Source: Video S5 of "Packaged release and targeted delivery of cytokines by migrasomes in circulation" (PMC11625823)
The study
The authors study how immune signalling proteins (cytokines) such as TNF-α and IL-6 are handled and secreted by cells, and whether cell migration and migrasomes matter for this. Migrasomes are large vesicles that form on retraction fibres at the trailing edge of migrating cells. The work uses mouse monocytes and cultured cell lines.

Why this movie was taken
Live imaging of cultured L929 cells stably expressing IL-6-GFP, untreated (left column, "Control") or treated with 10 µM GLPG0187 (right column), a compound used to inhibit cell migration and migrasome formation. Top row: IL-6-GFP alone (yellow), showing the tagged cytokine, including vesicles carrying it. Bottom row: the same fields with WGA stain added (cyan), which shows cell outlines and fibres; the text does not say exactly what WGA reports in this movie. One frame every 7 min, 26 frames, printed clock (HH:MM) 00:00 to 02:55. Scale bar 20 µm.

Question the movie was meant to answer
How is IL-6-GFP distributed within the cell over time, and does the distribution differ between control and GLPG0187-treated cells?

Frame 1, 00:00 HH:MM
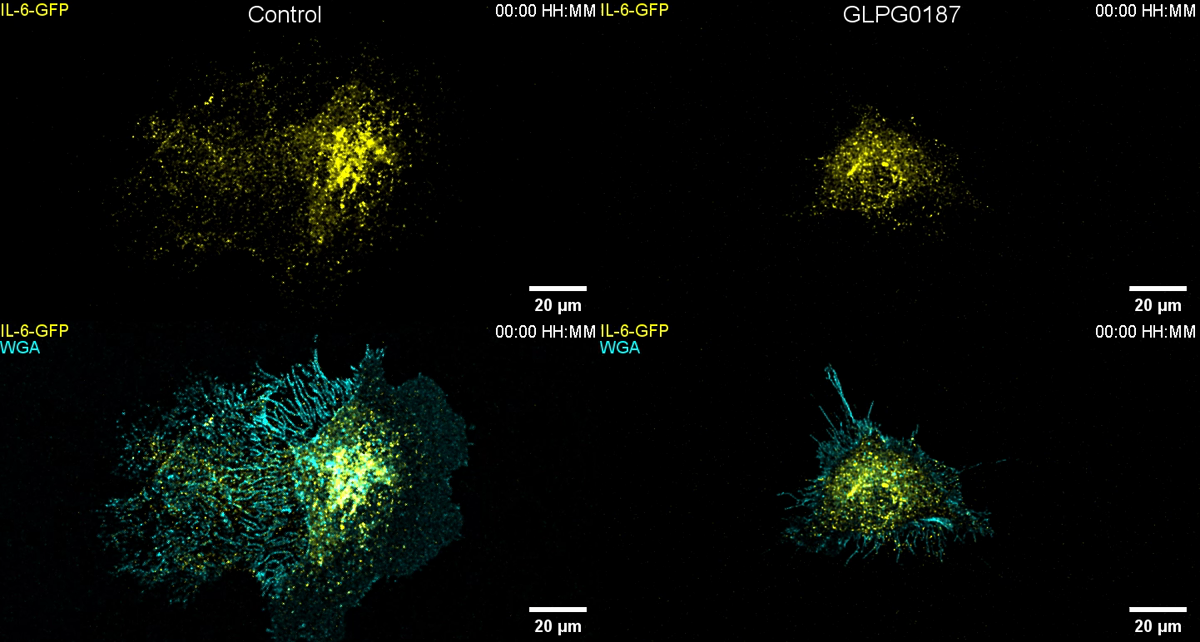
L929 fibroblasts make IL-6 as a secretory protein: it enters the ER, passes through the Golgi and normally leaves in vesicles that fuse with the plasma membrane. A crawling fibroblast also pushes out a lamella in front and, as its rear detaches, leaves membrane tethers called retraction fibres, on which migrasomes can grow. The experiment asks whether migration steers IL-6 carriers toward this trailing membrane. GLPG0187 is known from other work as an antagonist of RGD-binding integrins (PMC4381510), so it should weaken the grip that both traction and fibre anchoring need.

The control cell is already polarised and has evidently been migrating. It spreads a broad, thin lamella on one side and trails a dense field of WGA-stained fibres on the other. Its IL-6-GFP is concentrated in the cell body, probably in Golgi and post-Golgi compartments, while the front of the lamella holds very little. Many IL-6 puncta lie among the trailing fibres, consistent with cargo left there during earlier movement, although a single frame cannot show how they arrived or whether they sit inside migrasomes.

The treated cell is compact, with short fibres around most of its edge, one thick, branched fibre more than 20 µm long, and no broad trail. The long fibre shows that the drug has not abolished anchoring. Its IL-6 puncta stay mostly within the cell body, with a few among the edge fibres and no clear rearward bias.

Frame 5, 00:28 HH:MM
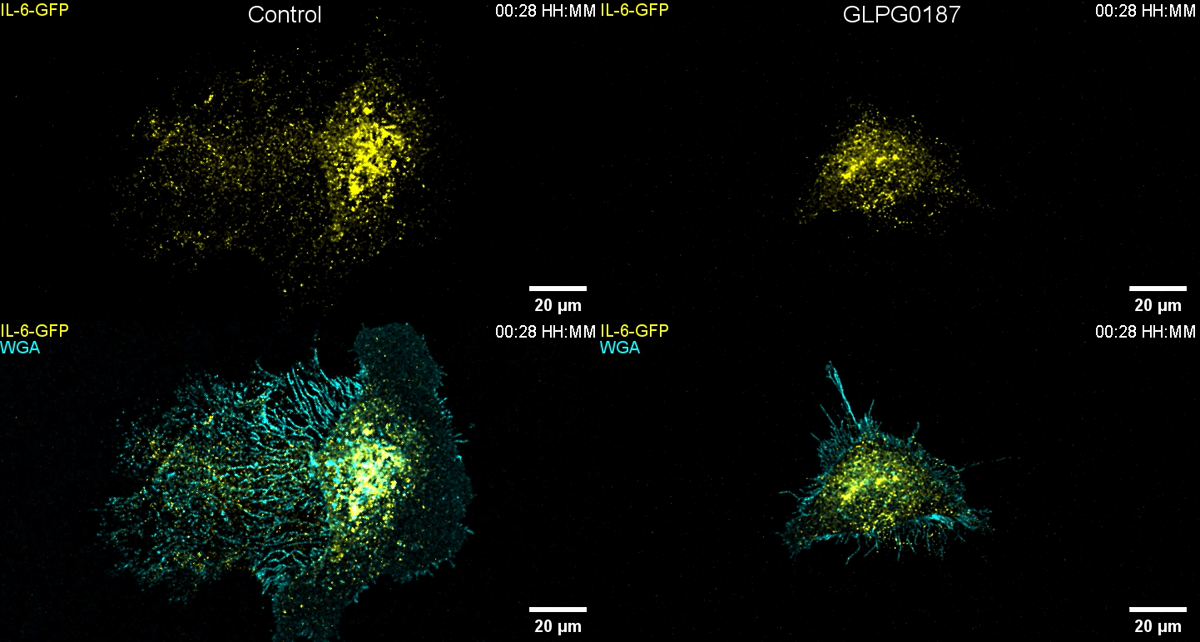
The control cell is still crawling. Its dense IL-6 region and the rear boundary of its body have moved several micrometres toward the lamella, while the fibre field behind has stayed in place. The fibres nearest the body now look more exposed, as expected if substrate-anchored membrane is drawn out as the rear withdraws. Most protrusion has been sideways: the lamella has spread along one flank and filled the notch there within about 15–20 minutes, while the foremost edge has gained little. Actin assembly has probably shifted along the front, so the cell may be broadening or starting to turn.

IL-6 carriers keep the same polarity, with few in the new lamella and many left among the fibres. This retention fits cargo stranded on the trail, but does not show fresh delivery into migrasomes.

The treated cell has barely moved and its edge fibres persist, so it still adheres despite the drug. Its IL-6 compartments rearrange within the body without moving outward.

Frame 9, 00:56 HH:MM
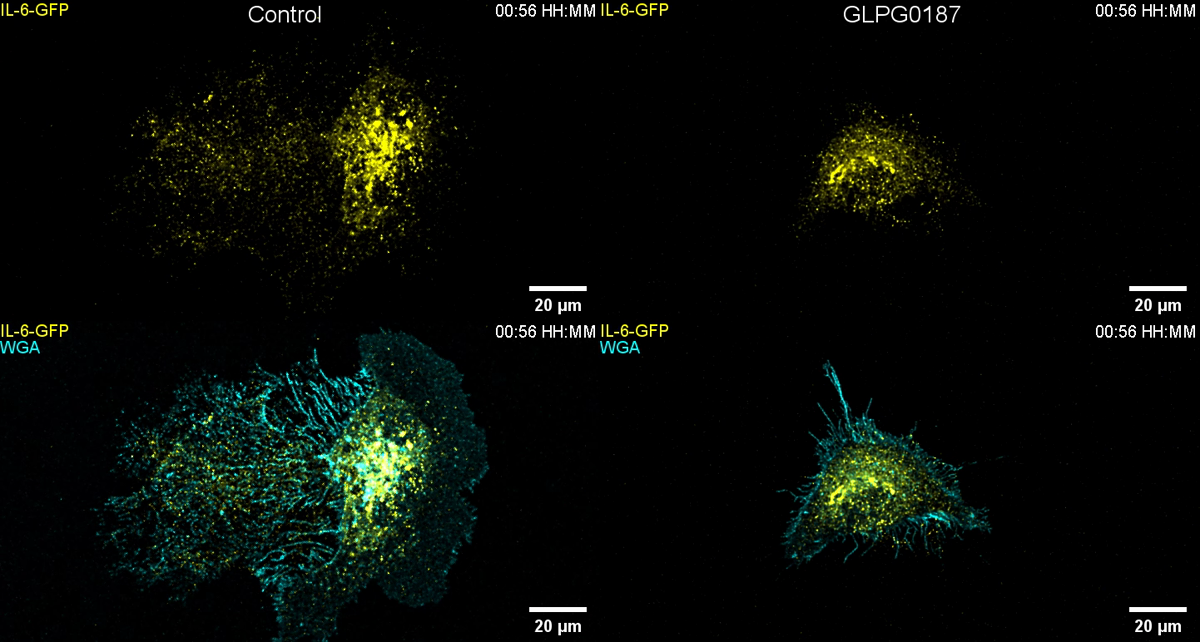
The control cell now protrudes in two sectors while its rear follows more slowly. One half of the front has moved forward by about 5–8 µm in 28 minutes and exchanged its short spikes for a smooth, convex lamella, probably as branched actin assembly spread along the edge. The other half has gained almost nothing forward, but a rounded lobe has pushed out roughly 10 µm along its flank, so the cell is broadening as well as advancing. The rear boundary came forward by about 3–4 µm, which will stretch the cell unless retraction catches up.

The main IL-6 mass moved about 4 µm with the cell body, as expected for Golgi and post-Golgi compartments. IL-6 puncta stay sparse in the lamella. Those on the older trail remain fixed in the same positions without a clear loss of signal, and the ground just uncovered behind the rear also holds puncta. The cell therefore seems to leave IL-6 behind as it moves, rather than merely having done so earlier; this does not show whether the cargo is inside migrasomes or released.

The treated cell stays put. A faint protrusion at one corner appeared and vanished within about 15 minutes, suggesting it can still extend membrane but not stabilise it. Its brightest IL-6 now forms an arc around a dimmer area, probably Golgi-like membranes beside the nucleus.

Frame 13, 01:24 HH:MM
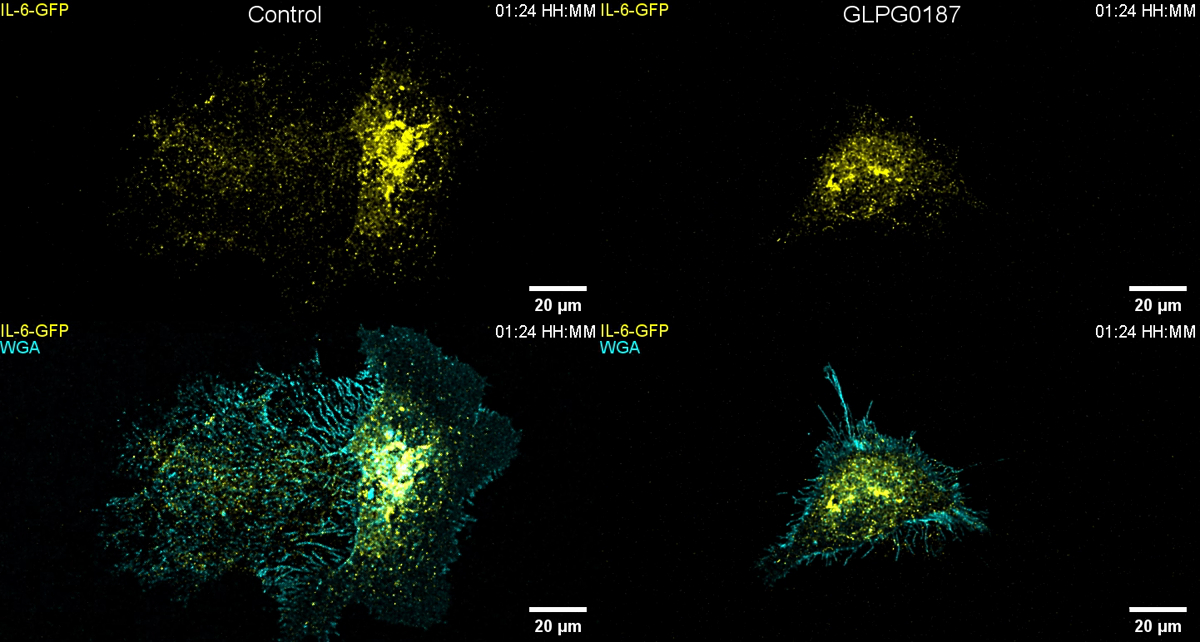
The control cell has narrowed its forward protrusion to one sector of the front. A small bulge by 01:03 became a rounded lobe by 01:10 and ended about 10 µm beyond the earlier edge, while the neighbouring parts of the front gained much less. Actin assembly has probably become focused there, setting a new leading point. The lobe on the lower-gaining flank also kept spreading sideways. The rear boundary followed by roughly 5 µm and straightened where fibres converged on it, suggesting that contraction is pulling the body away from anchored membrane.

The IL-6 mass in the cell body moved about 5 µm too. It looked ring-like around 01:17, but its pattern is rebuilt almost completely from one frame to the next, as expected for mobile secretory carriers and Golgi membranes. The trail is the opposite: its puncta keep the same positions. Ground uncovered as the rear advanced now carries puncta too, so IL-6 is being left behind during this movement, although its passage into fibres is not resolved. The new lobe holds almost no puncta, so IL-6 carriers do not follow the protrusion.

The treated cell stays in place, but one corner lengthened by about 10 µm with some back-and-forth and carries a few IL-6 puncta. The drug therefore leaves some protrusion intact. Its perinuclear IL-6 arc broke into clumps, although a focus shift could contribute.

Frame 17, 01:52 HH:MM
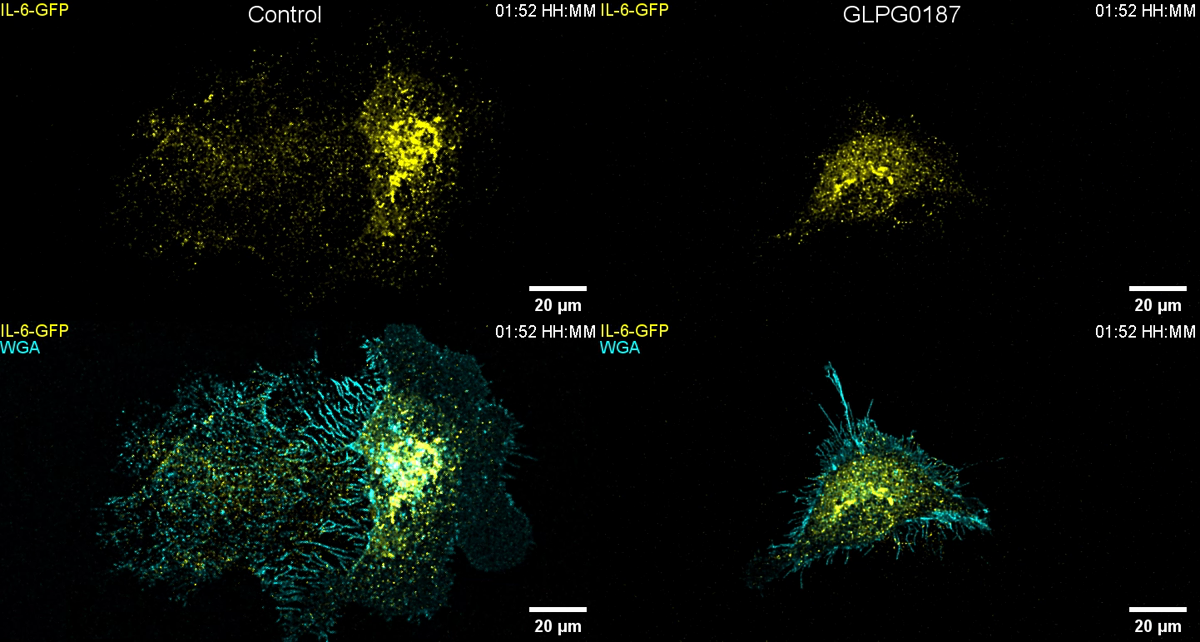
The control cell has lost its leading point and replaced it with another. The lobe kept advancing until 01:45, to about 10 µm beyond its 01:24 edge, and then lost nearly all of that gain by 01:52, leaving fine spikes. A second smooth, rounded lobe had already emerged beside it at 01:38, before the first collapsed, and was the foremost part of the cell by 01:52. The earlier "new leading point" was therefore temporary. Adhesions under the first lobe probably failed to hold it against contraction, so the spikes may be membrane tethered at remaining attachments. Because the second lobe came first, the two sectors may have competed for actin assembly or membrane.

The main IL-6 mass and the rear boundary both moved forward about 5 µm, so cargo-bearing membranes keep following the cell body despite the unsettled front. On the trailing flank, a thin sheet that had stayed attached is narrowing into parallel fibres. Both lobes contain few IL-6 puncta. Trail puncta remain where they were left, and the newly uncovered strip carries its own, somewhat fewer or dimmer ones.

The treated cell remains in place. One corner extended a thin sheet by 01:38, largely withdrew it by 01:45 and extended it again, supporting unstable protrusion. Its IL-6 clumps again form an arc around a dim, probably nuclear, area.

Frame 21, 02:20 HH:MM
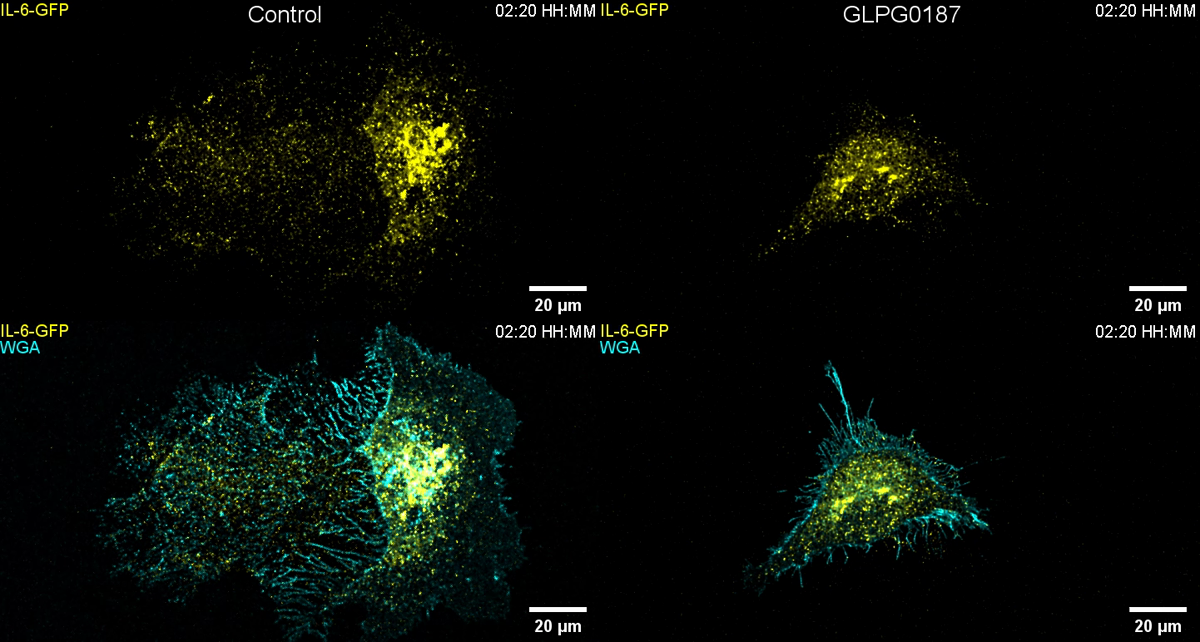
The control cell keeps failing to consolidate its new front. The flank lobe broadened until 02:06, when another smooth lobe stood out on the opposite side of the front. By 02:13 most of this edge had fallen back by about 4–8 µm to a nearly straight, WGA-rich line. Only the outermost part of the flank lobe still reached out, and it withdrew roughly 10 µm by 02:20 as a smooth lobe re-formed on the opposite side. The front is on average no farther forward than at 01:52. Protrusion continues, but new adhesions probably do not mature fast enough to resist contraction and membrane tension. The rear still advanced by a few micrometres, and its boundary became a smooth, WGA-rich arc between fibre attachments, as expected for a contractile edge pulling against anchored points. The sheet on the trailing flank has now been replaced largely by parallel fibres.

The main IL-6 mass moved forward about 3 µm, in step with the rear, and its internal pattern keeps changing from frame to frame. The lamella stays sparse in puncta, while those on the trail stay fixed.

The treated cell stays put. At 01:59 the withdrawing corner left a fine strand carrying a row of bright IL-6 puncta, which had gone by 02:06, probably pulled back or detached. Thin sheets stood at two corners at 02:13 and had largely withdrawn from one by 02:20. IL-6 carriers can therefore reach an extended edge, and briefly a fibre, without net migration.

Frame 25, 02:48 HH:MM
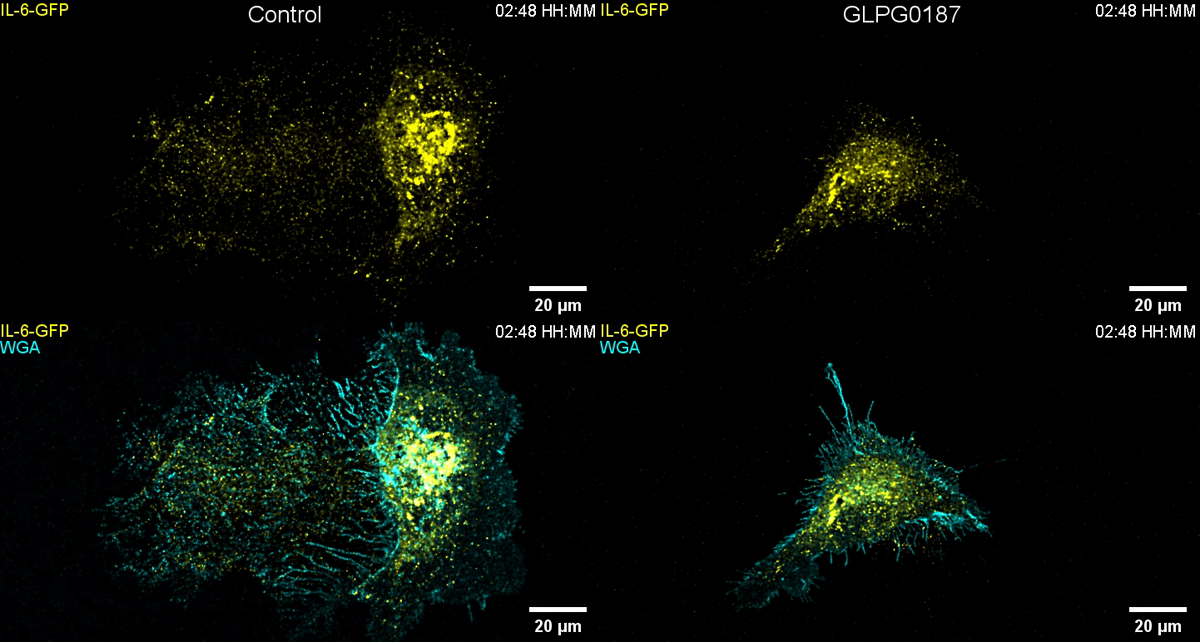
The control cell has stalled at the front while its rear still creeps forward. At 02:27 it had smooth sheets at both ends of the front. By 02:34 the sheet on the flank had collapsed by roughly 15 µm, whereas the other lobe held its tip but lost its smooth outline and became spiky. Smaller lobes then advanced in turn, leaving a scalloped, WGA-rich edge with only about 2 µm of average gain by 02:48. Protrusion is therefore cycling without consolidating, probably because new adhesions still do not hold against contraction. The rear arc and the IL-6 mass each advanced about 3 µm, and the anchored fibres stayed in place.

The IL-6 mass stays in the body as a changing mesh. A few bright puncta now lie at one trailing flank beside the fibres; these could be rearward carriers, but their origin was not resolved.

The treated cell has not migrated, but one corner broadened into a thin sheet from 02:41 and extended further by 02:48. Its brightest IL-6 compartment shifted from central clumps to a streak on that side, with puncta leading into the corner. Golgi-derived traffic is probably orienting toward this protrusion, as seen about 20 minutes after protrusion in migrating epithelial cells (PMC8963884), although cell-shape change could also move these membranes. The tip of its long anchored fibre has meanwhile swollen, by 02:34, into a round WGA-positive vesicle nearly 2 µm wide, resembling a migrasome. It holds no visible IL-6, so swelling and IL-6 loading are separable here.

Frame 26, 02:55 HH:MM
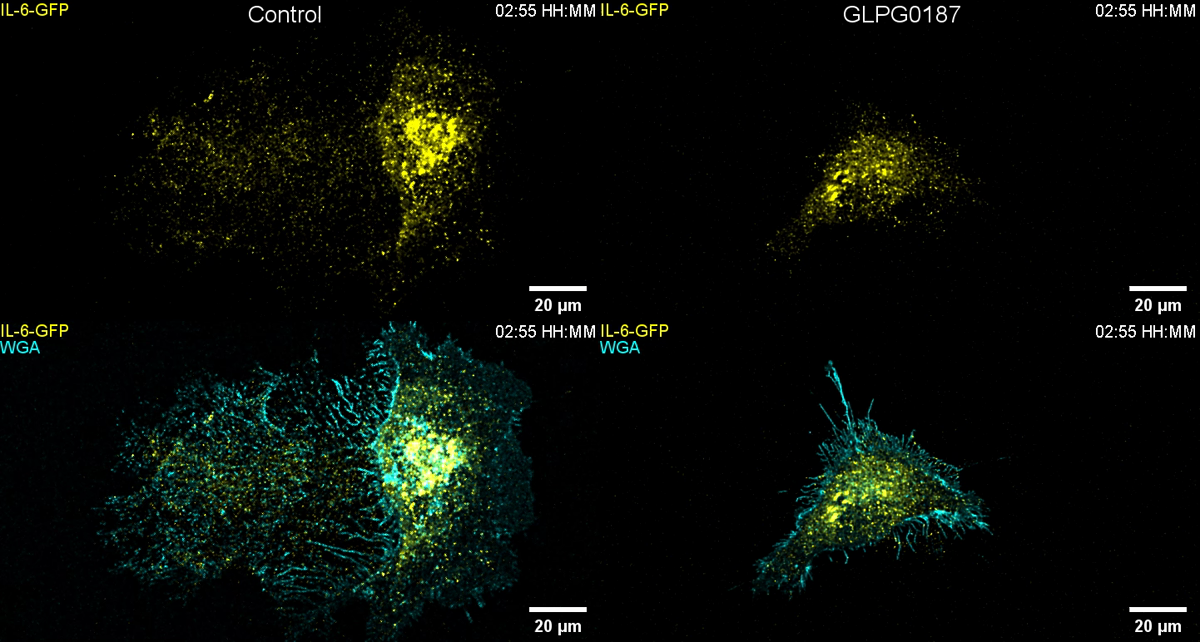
The control cell protrudes again after its stall: smooth lobes on the front advanced about 5–10 µm in 7 minutes, on either side of a spiky, WGA-rich notch that stayed behind. Actin assembly has probably restarted beside a point still held back by contraction, but earlier lobes collapsed, so this gain may not last. The rear arc and fibres hardly moved. The lamella stayed poor in IL-6 puncta. The bright puncta at the trailing flank did not persist in place, so they give no evidence for delivery into the fibres.

The treated cell partly withdrew its corner sheet by about 6–7 µm, leaving a narrower, WGA-rich edge. The IL-6 streak became clumps, yet these lie even closer to the corner, which still holds at least as many puncta as before. This supports IL-6 membranes having shifted toward that protrusion despite its retreat, although the extending cell shape could still carry them there. The vesicle at the tip of its long fibre persists without visible IL-6.

Over three hours, the control cell carried its IL-6 compartment forward by about 27 µm and left fixed puncta on the ground it uncovered. The treated cell did not move away, but one corner lengthened by roughly 20 µm and its IL-6 stayed mostly in the body.

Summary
L929 fibroblasts load IL-6 into secretory membranes and, as they crawl, leave anchored retraction fibres behind. The control cell already had a lamella and a fibre trail carrying IL-6 puncta at 00:00. It broadened and advanced, then formed a leading lobe around 01:10 that collapsed by 01:52; later lobes also collapsed or stalled. The front gained only about 3 µm on average between 01:52 and 02:48, then about 3 µm more by 02:55. Over the whole movie the front, the rear and the IL-6-rich body each moved about 25 µm, so the cell translocated despite its unstable edge. Protrusion probably continued without adhesions firm enough to hold it, while rear retraction went on exposing fibres. The IL-6 pattern in the body, probably Golgi-related, changed almost completely within 7 minutes, whereas trail puncta kept the same positions for nearly three hours.

The GLPG0187-treated cell stayed in place, with short edge fibres and one long one. It extended and withdrew thin sheets, yet one corner kept roughly 20 µm of net lengthening at 02:55, and its brightest IL-6 shifted toward that corner. Weakened integrin grip could explain protrusion without migration.

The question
The movie answers this partly. In the control cell, IL-6-GFP has two persistent locations, the cell body and the trail behind it, with little in the lamella (00:00, 00:56, 01:52, 02:55). Ground uncovered during the movie also carries fixed IL-6 puncta, so the cell leaves IL-6 behind as its rear advances. In the treated cell, IL-6 stays mostly in the body; a few puncta lie among edge fibres, some enter the lengthened corner, and a strand bore puncta briefly at 01:59. The distributions therefore differ between these two cells. However, the difference already existed at 00:00, and only one cell is shown per condition. Other work in L929 cells reports secretory carriers redirected to the rear and moved into migrasomes by Myosin-5a (PMC11291916), but 7-minute sampling here did not resolve carriers entering fibres. Trail puncta coincide with WGA more often than chance (about 40–50% against 20–30%), yet nothing identifies them as migrasomal. Neither directed delivery nor secretion is shown.

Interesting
1. The control trail breaks up with age: continuous fibres near the body at 00:00 fall to less than half their piece size by about 00:56 and stay beaded, while older trail and the treated cell's edge fibres show no comparable steady break-up. Bleaching alone is therefore unlikely. Retraction fibres may be severing and leaving cargo-bearing remnants. Fairly sure of the pattern. Test with faster imaging, a membrane marker and tetraspanin-4.

2. Newly exposed trail is poorer in IL-6 than older trail (about 8–10 against 15–17 signal units at 02:55), more through dimmer puncta than fewer. Cargo loading may be intermittent, or the older ground may have received more carriers. Sure of the pattern in this cell, unsure of the cause. Test with photoconvertible IL-6, scoring puncta against deposition time and cell speed.

3. The tip of the treated cell's long fibre swells by 02:34 into a round, migrasome-like vesicle nearly 2 µm wide without visible IL-6. Swelling may need only an anchored fibre, and IL-6 loading something more. Low confidence from one vesicle; test with tetraspanin-4 and many fibres per condition.

4. WGA-rich patches lie within the control cell's IL-6 cluster from 00:00 at a steady level, but hardly in the treated cell. Internalised WGA may reach endosomes or the Golgi, perhaps less when integrins are blocked. Low confidence; thickness or focus may differ. Test with pulse-chase WGA uptake and organelle markers.

